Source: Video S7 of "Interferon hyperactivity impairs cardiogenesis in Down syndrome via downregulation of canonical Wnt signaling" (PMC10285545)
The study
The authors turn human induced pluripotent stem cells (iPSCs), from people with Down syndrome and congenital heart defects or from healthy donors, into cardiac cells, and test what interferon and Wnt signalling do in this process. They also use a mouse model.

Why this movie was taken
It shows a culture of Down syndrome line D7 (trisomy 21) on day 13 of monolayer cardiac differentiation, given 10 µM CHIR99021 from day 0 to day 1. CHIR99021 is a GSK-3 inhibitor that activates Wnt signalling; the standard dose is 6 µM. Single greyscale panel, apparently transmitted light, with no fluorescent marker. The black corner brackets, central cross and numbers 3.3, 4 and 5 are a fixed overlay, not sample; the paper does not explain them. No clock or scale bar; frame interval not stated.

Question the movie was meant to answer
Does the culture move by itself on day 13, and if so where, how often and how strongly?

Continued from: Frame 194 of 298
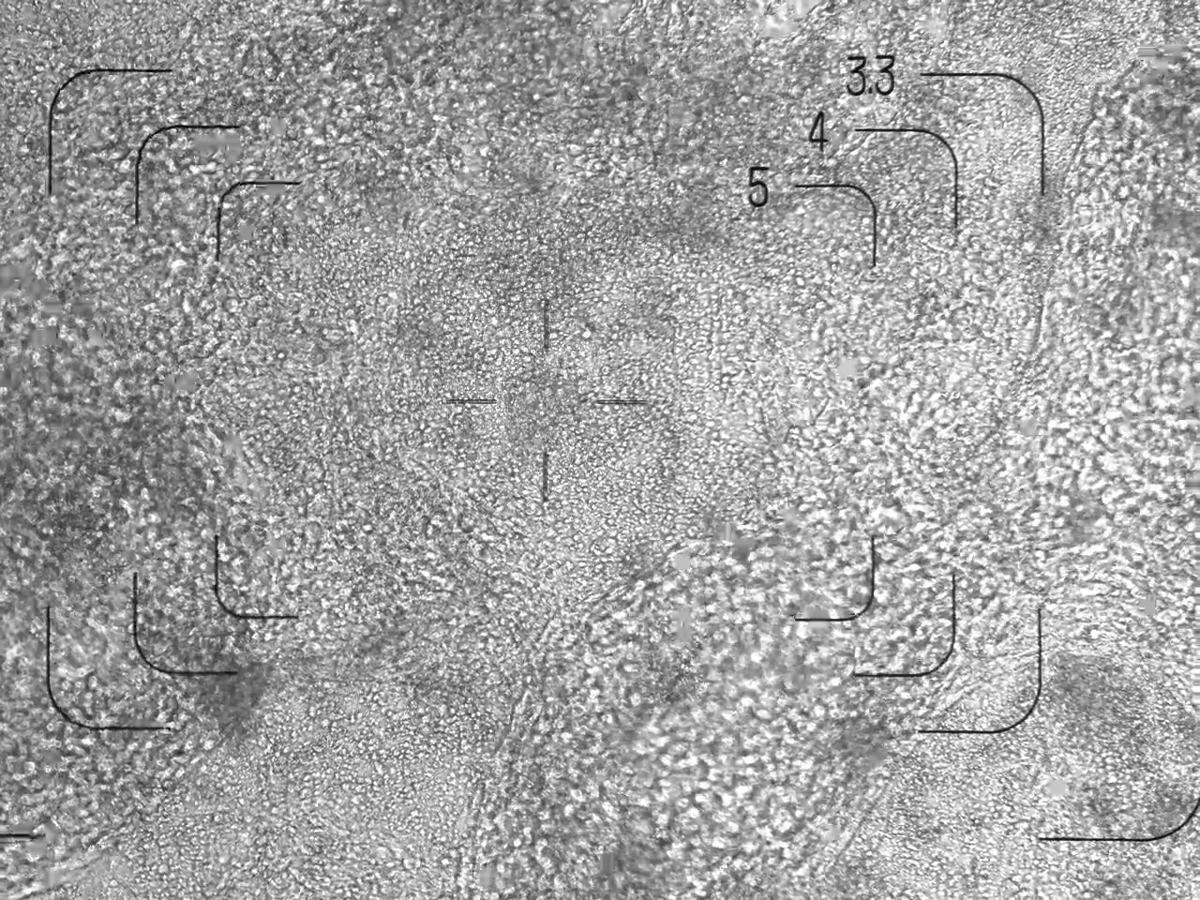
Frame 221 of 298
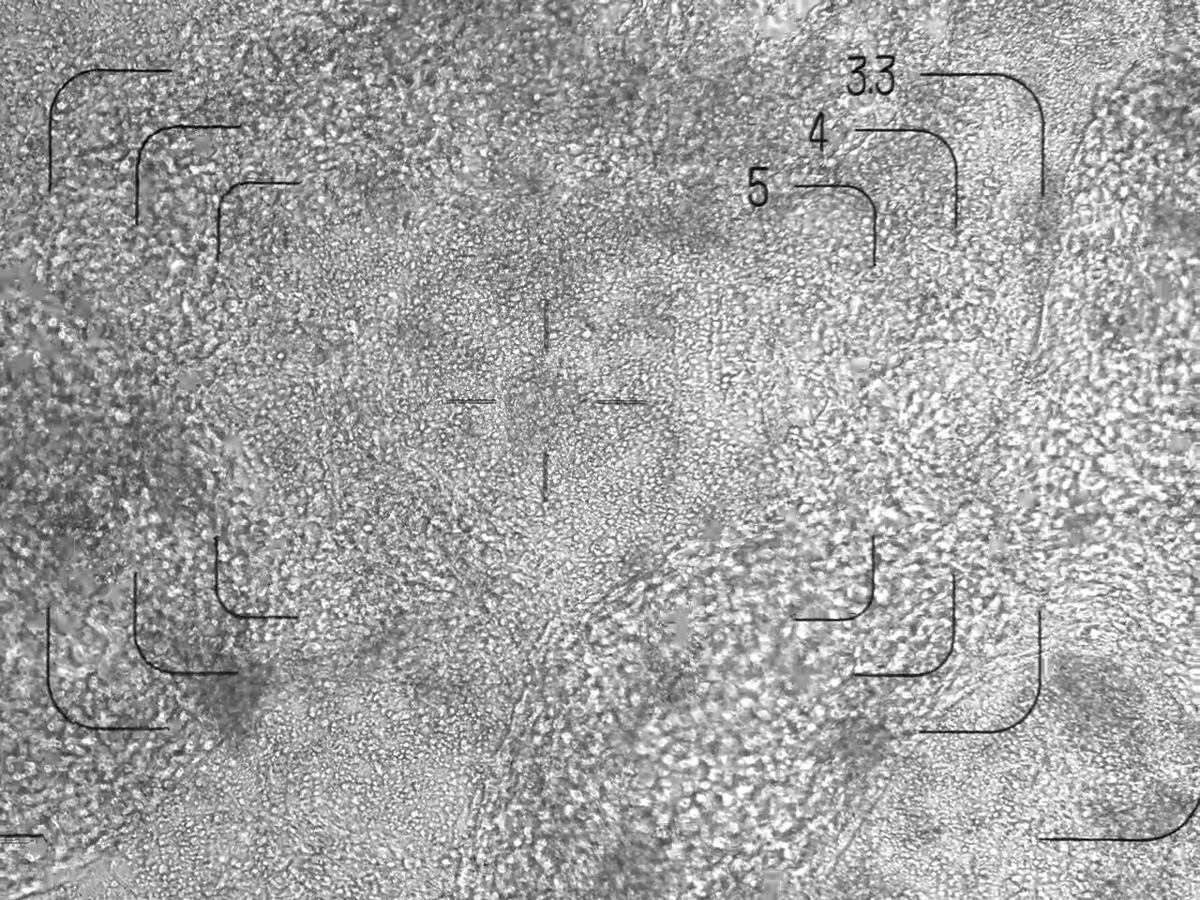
The sheet makes one more full beat, starting near frame 214, about 30 frames after the last. It peaks three frames later, and by the end of this interval the tissue is nearly back at rest. The scattered smears still visible on both flanks are compression lagging behind this movement, not a separate twitch.

The beat comes slightly sooner than the usual 31 to 32 frames but is just as strong and follows the same pattern. The coarse tissue shortens on both sides of the smooth centre, which stays nearly still. Spontaneous beating in iPSC-derived cardiomyocytes normally varies from one beat to the next, because the slow depolarisation that sets the pause depends on several small currents and on calcium released from stores. A change of one or two frames fits such variability, although an unevenly sampled recording could mimic it.

Full recoil again leaves the ridge, dark middle and strands where they were, so contraction remains entirely reversible.

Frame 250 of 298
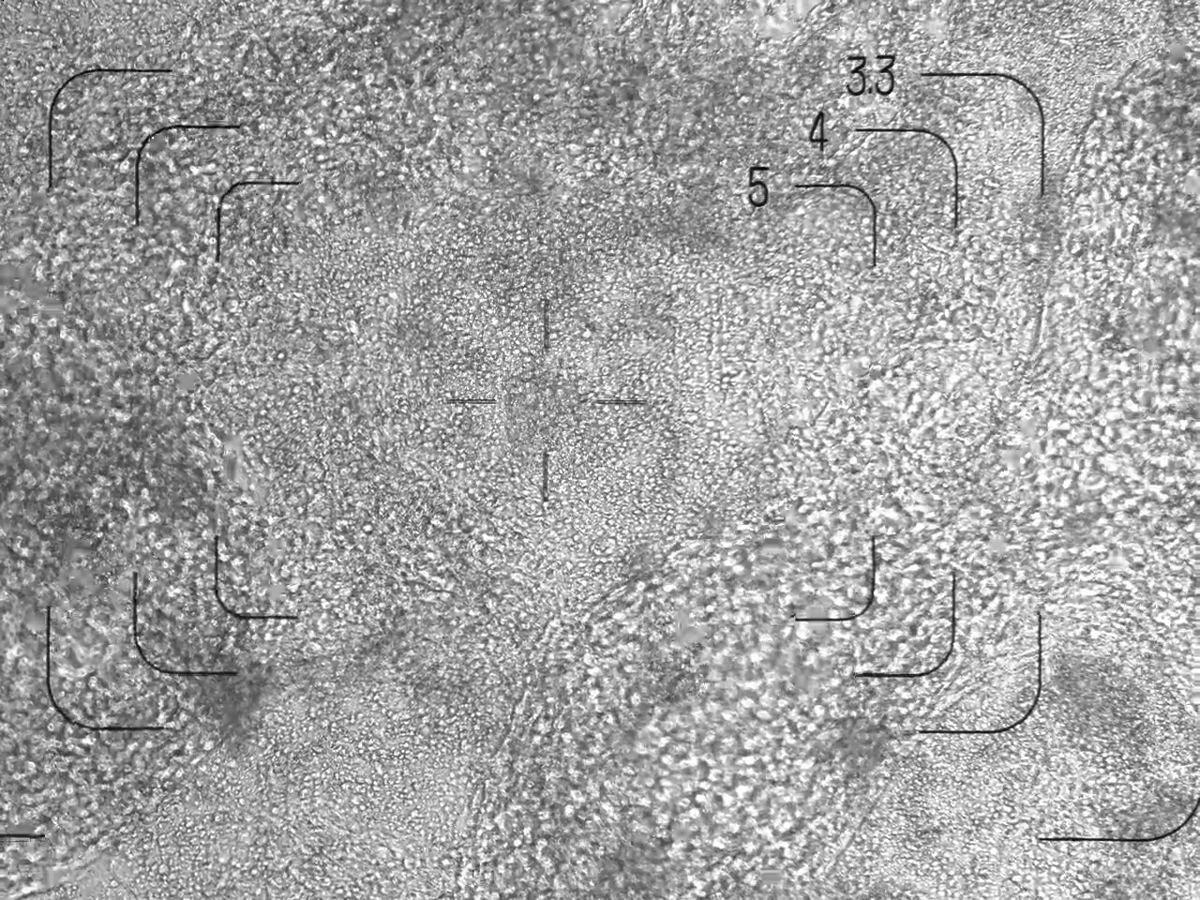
The sheet rests, then beats again from about frame 243, peaking three frames later and almost relaxed by the end of this interval. The pause has shortened once more: this beat follows the last by about 29 frames, the shortest gap so far. The contraction is no weaker, so the shorter rest still leaves the cells time to recover their excitability and refill their calcium stores.

As before, tissue on the flank opposite the ridge converges on its dark middle, while the coarse tissue beside and beyond the ridge moves toward the bordering strands and stretches its margin with the thin centre. The curved strand and the smooth area behind it move far less. Contractile pull is therefore taken up between the coarse tissue and this border, which may be stiff matrix or non-muscle cells.

The smeared patches in the last frame, including slight distortion of the fixed brackets, are compression left over from the movement. They mark where the tissue has just moved but add no beat of their own.

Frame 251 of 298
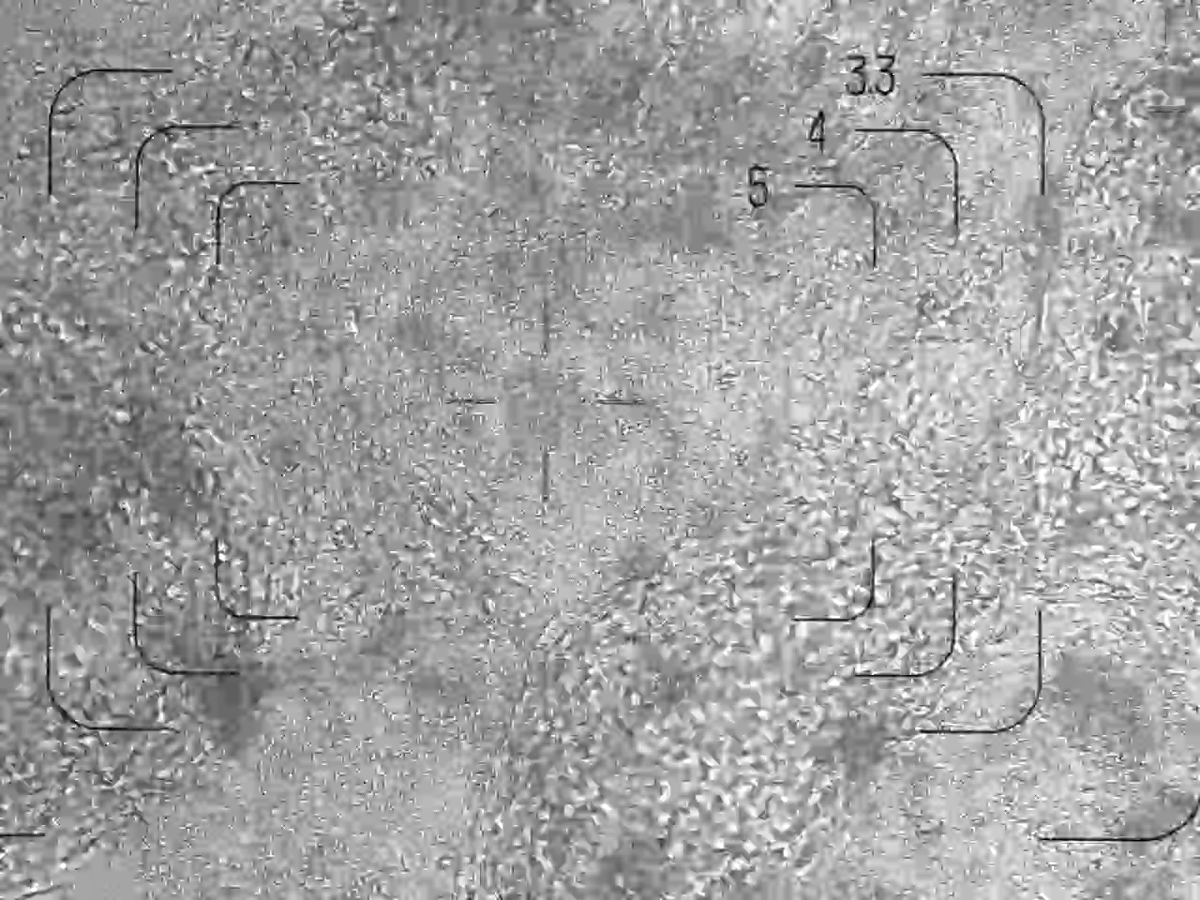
The sheet makes no new movement in this single frame step; it is only finishing its relaxation from the beat just before. The sudden loss of detail spans the thick ridge, the thin cobblestone centre and even the fixed cross, so it is a whole-image compression reset, not cells shortening or dying.

The contrast with a real beat is useful. A beat displaces the coarse tissue on both sides and leaves the centre nearly still, with every region moving in its own constant direction and then returning. The reset instead changes all regions at once, moves nothing in any direction, and erases the fine cobblestone most because its contrast is lowest. Coarse grain surviving here therefore says nothing about which cells are muscle. The ridge, dark patches and strands keep their arrangement through the reset, so the underlying tissue is unchanged.

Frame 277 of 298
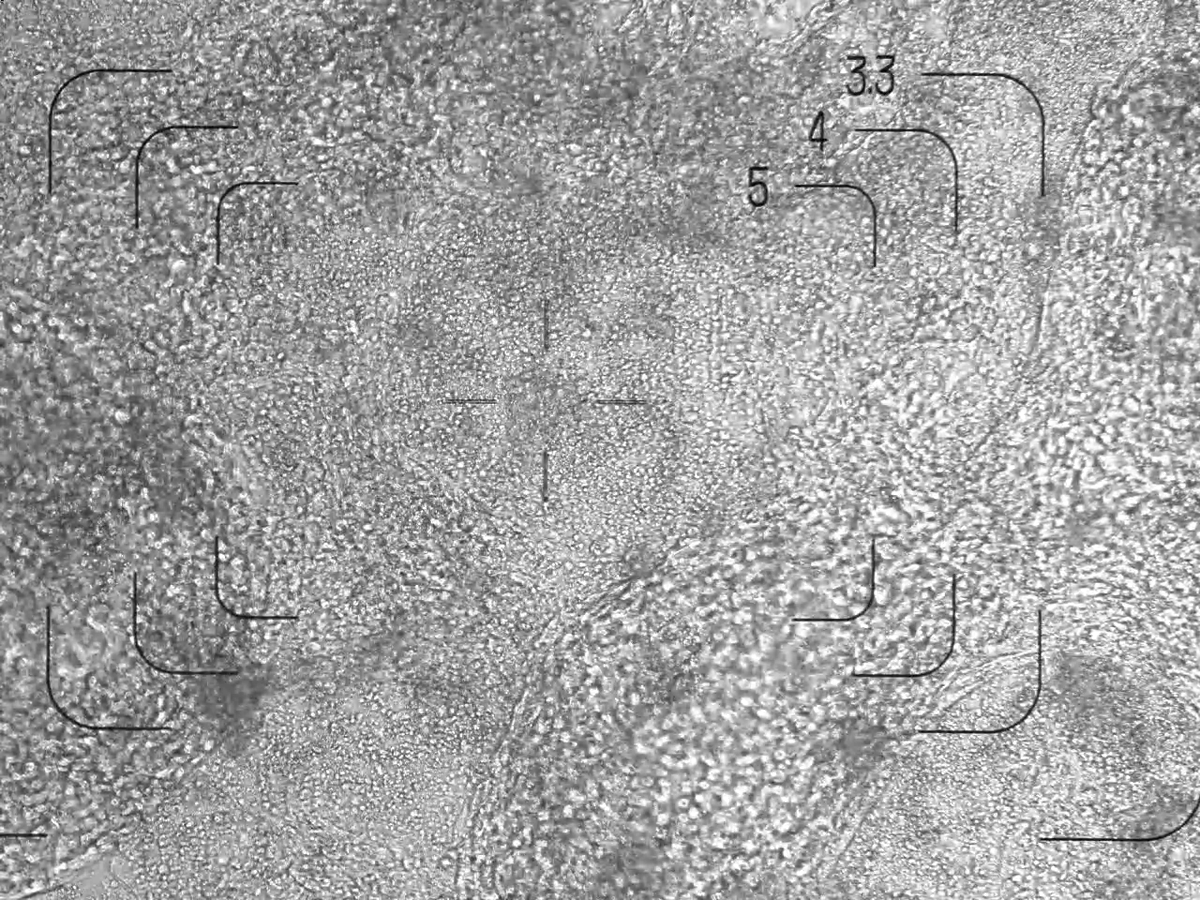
The sheet is at rest between beats. The last trace of relaxation dies away in the first frames, and then the ridge, the tissue beyond it and the opposite flank stay in place while fine detail returns after the compression reset. Ridge, strands and cobblestone areas come back exactly where they lay, so the beating has left no lasting stretch.

The pause is longer than usual. About 34 frames have passed since the last beat began, against 29 to 32 for the earlier ones. After an early beat, a later one could simply restore the average, as when the pacemaking region's slow depolarisation varies from cycle to cycle. Lower excitability or one blocked impulse would also lengthen a pause, but a block should roughly double it, so a full missed beat is not yet indicated. Repeated or dropped frames near the reset cannot be excluded. Resting cardiomyocytes and inert cells look alike here, so the beats, not this pause, reveal which tissue is muscle.

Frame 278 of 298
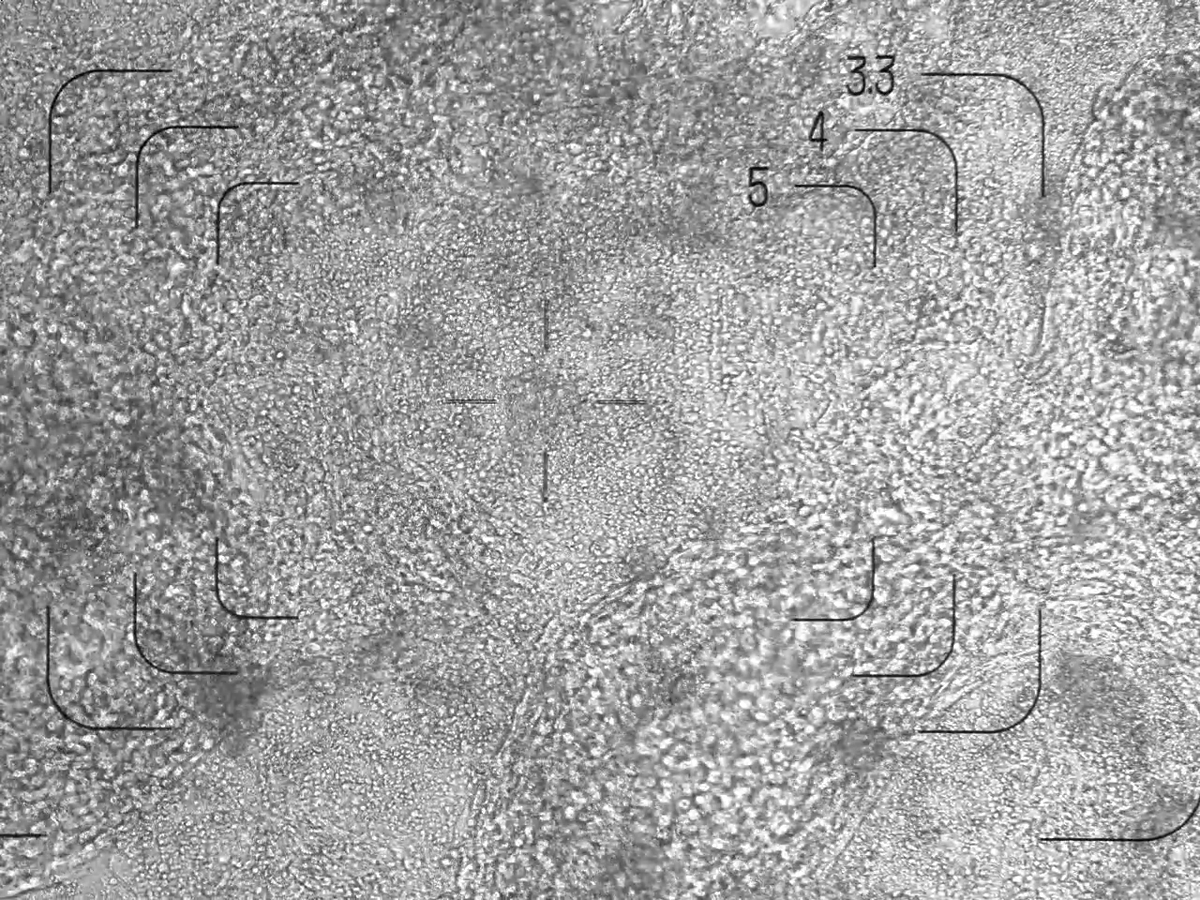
The sheet starts a new beat. In this single frame step the coarse tissue of the ridge, the tissue beyond it and the opposite flank all move at once against the fixed overlay, already covering more than half of a beat's usual distance. The curved strand and the thin cobblestone centre barely move. So abrupt a start in separated regions means the muscle areas are excited nearly together: gap junctions spread the action potential, calcium enters and triggers further release, and sarcomeres begin to shorten across the coarse tissue within one frame.

The beat follows the last by about 35 frames, the longest gap so far, after one of about 29. The two together span 64 frames, twice the usual 32. An early beat followed by a late one would do this without changing the average pace, which suggests variation in the pacemaking cells rather than a lasting slowdown. Frames lost or repeated around the compression reset could give the same figures.

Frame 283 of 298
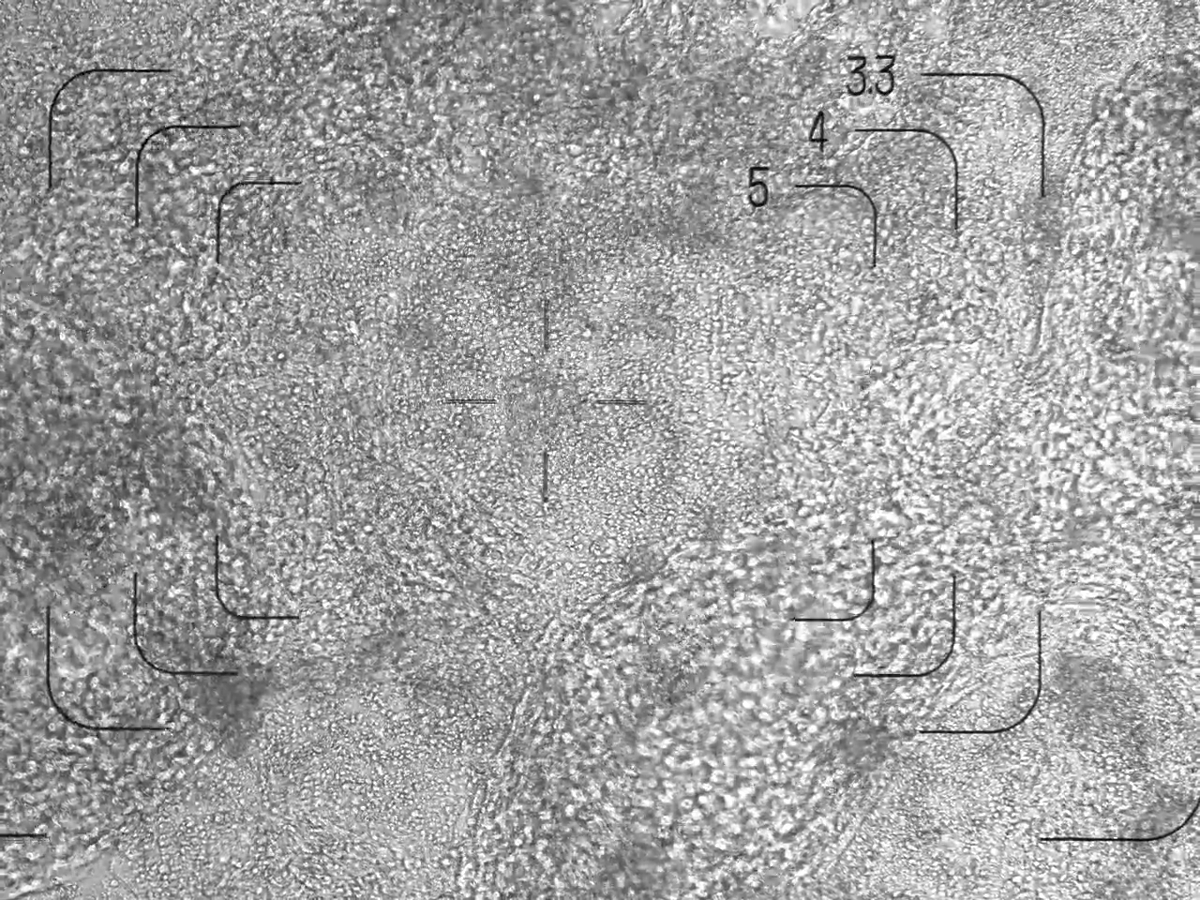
The sheet reaches full contraction and begins to relax. The pull peaks two to three frames after the previous view. Tissue on the opposite flank converges on its dark middle, and the coarse tissue on the ridge side is drawn toward the bordering strands. By the last frame it is already recoiling. The strands and the thin cobblestone centre move far less throughout.

Relaxation is not simultaneous. The opposite flank has lost roughly two-thirds of its displacement by the last frame, while the ridge and the tissue beyond it still hold more than half. The same order has appeared in earlier beats, so it belongs to the tissue rather than to chance. The ridge cells may have longer action potentials or clear calcium more slowly through SERCA and sodium-calcium exchange, or thick tissue may simply recoil later under its own load. At video rate the difference is only about 30 to 40 milliseconds.

The smearing along the moving edges is compression following real motion.

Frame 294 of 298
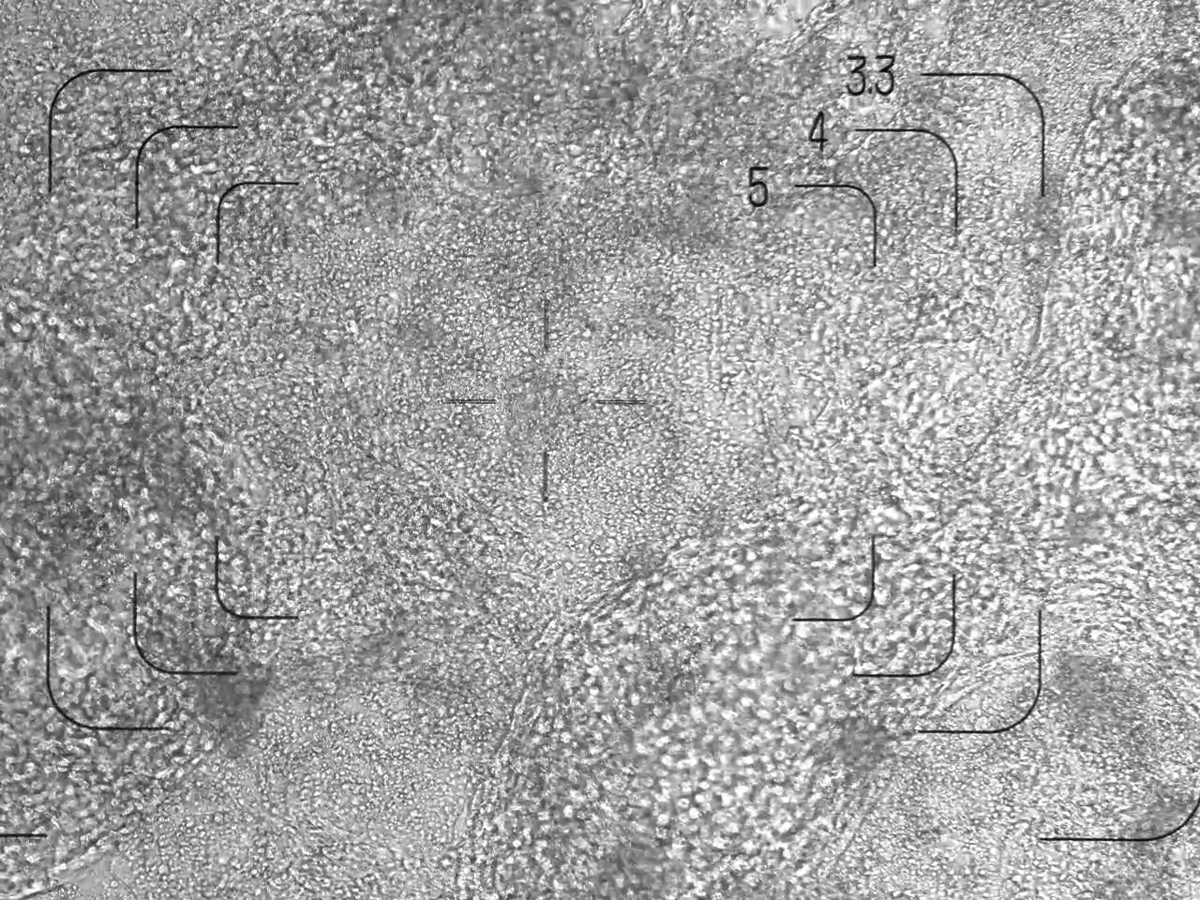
The sheet finishes relaxing and returns to rest. The ridge and the tissue beyond it, which still held part of the pull at the start, slide back within about three frames and come to lie where they were before the beat; a small residue then fades over the next several frames. Tissue and texture return together along the line on which they were drawn, as expected when sarcomeres lengthen and the stretched margins recoil.

Counted from its onset, the whole contraction and return take about eight frames, or roughly a third of a second at video rate. This fits calcium rising and being cleared in iPSC-derived cardiomyocytes, and leaves most of each cycle as rest, when pacemaker currents can bring the membrane back to threshold.

The sheet shows no tear, no lasting shift and no second twitch. The small dark spot lies a little away from where it began the movie, but the tissue beneath has returned, so that drift is not contraction.

